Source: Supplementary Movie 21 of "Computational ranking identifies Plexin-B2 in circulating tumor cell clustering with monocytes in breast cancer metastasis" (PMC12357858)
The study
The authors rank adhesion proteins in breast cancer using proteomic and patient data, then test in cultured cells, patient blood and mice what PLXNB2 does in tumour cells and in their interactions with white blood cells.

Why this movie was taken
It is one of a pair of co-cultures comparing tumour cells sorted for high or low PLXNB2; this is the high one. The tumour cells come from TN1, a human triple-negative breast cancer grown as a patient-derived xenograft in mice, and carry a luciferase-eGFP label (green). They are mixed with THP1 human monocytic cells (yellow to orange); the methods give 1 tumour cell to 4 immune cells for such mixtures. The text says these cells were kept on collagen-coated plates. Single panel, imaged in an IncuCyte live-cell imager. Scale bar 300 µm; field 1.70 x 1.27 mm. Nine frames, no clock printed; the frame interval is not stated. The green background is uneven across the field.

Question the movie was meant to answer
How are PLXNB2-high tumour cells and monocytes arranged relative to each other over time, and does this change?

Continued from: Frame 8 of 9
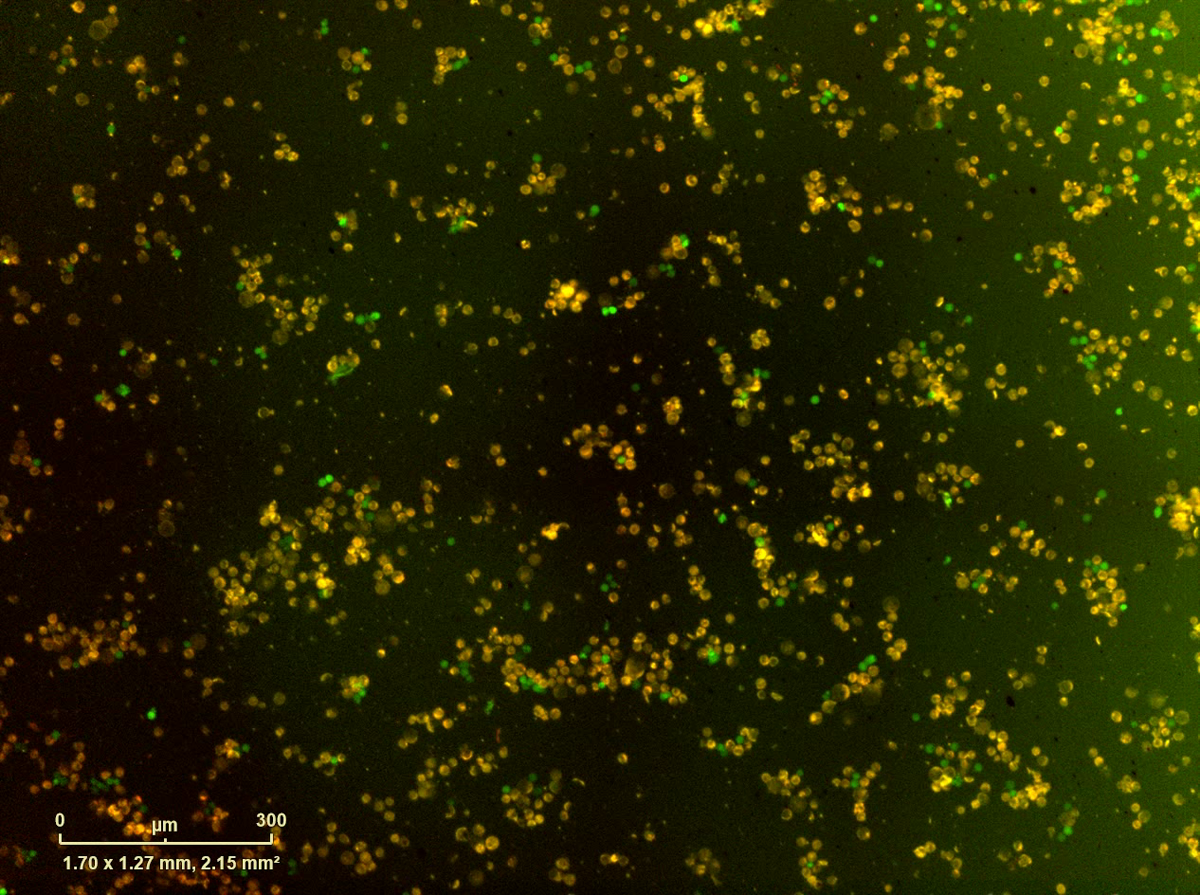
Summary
Mostly round, weakly anchored tumour cells and suspension-type monocytes share a collagen surface, meet and stay together where adhesion resists whatever moves them. No clock or interval is given, so timing is by frame. In frame 1 the two populations are dispersed. Frame 2 is an apparent focus miss; the PLXNB2-low partner movie is blank at the same frame, so the fault is probably shared. By frame 3 monocytes have gathered into loose groups and most tumour cells lie beside a monocyte. Groups compact in frame 4, some tighten while others split in frames 5–6, and several merge or condense in frames 7–8. Frame 9 repeats frame 8 and adds no time point. The central mixed aggregate keeps tumour cells from frame 3 to frame 8, although it loosens at the end. Monocyte–monocyte adhesion, possibly through LFA-1 and ICAM-1, probably drives much of the clustering, and cell crawling or local drift supplies encounters. Plexin-B2 could stabilise tumour contacts through semaphorin binding, but the mechanism is not visible here. I saw no clear killing.

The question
The arrangement changes from a dispersed mixture to patchy groups, and tumour cells end up beside monocytes more often than chance. The share of tumour cells with a monocyte within about a cell diameter (22 µm between centres) is 60% in frame 1, within the range chance could give, then 76% in frame 3, about 80% in frames 4–5 and 86% in frame 8, against roughly 55% expected from random arrangement in frames 3–8. Tumour–tumour contact stays near the random level. In the PLXNB2-low partner the same measure goes from 45% to 54% in frame 3, near chance, and to 67% in frame 8, against just over 50% expected. The high culture therefore mixes sooner and more strongly, as PLXNB2-supported contact would predict. This is one field each, the high field starts with more monocytes (about 1300 against 875), and sorted cells may differ in more than PLXNB2, so it supports a PLXNB2 effect without proving it. Overlap in dense groups makes the counts approximate. The first transition is hidden by frame 2, and the rate is unknown.

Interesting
1. A broad, spread tumour cell left of centre is bare in frame 1, carries about three monocytes by frame 3 and keeps monocytes to frame 8. Between frames 5 and 6 it moves about 90 µm with them, past monocytes that stay put. A crawling tumour cell may collect and transport monocytes. The joint movement is clear; crawling is an inference. Image faster, with membrane markers and an actin inhibitor.

2. A bright tumour cluster on the left moves about 75–90 µm per frame from frame 3 to frame 6, then slows once it touches monocytes, to about 35 and then 16 µm. Most cells in the field shift only a few micrometres, with no shared direction, so a general current is unlikely. Contact with a group may anchor a moving tumour cell. Confidence is moderate, because identities were matched across gaps and this is one cluster. Compare tumour-cell speed before and after contact in high and low cultures, with inert beads to report flow.

3. Many monocytes have a bright cap of label on one side, already in frame 1. The caps point in no common direction, so image shift or blur is an unlikely cause. They could mark polarised membrane, internalised label or a contact site. The cap is clear; its meaning is uncertain. Image confocally with membrane, endosome and LFA-1 markers, and test whether caps face neighbouring cells.

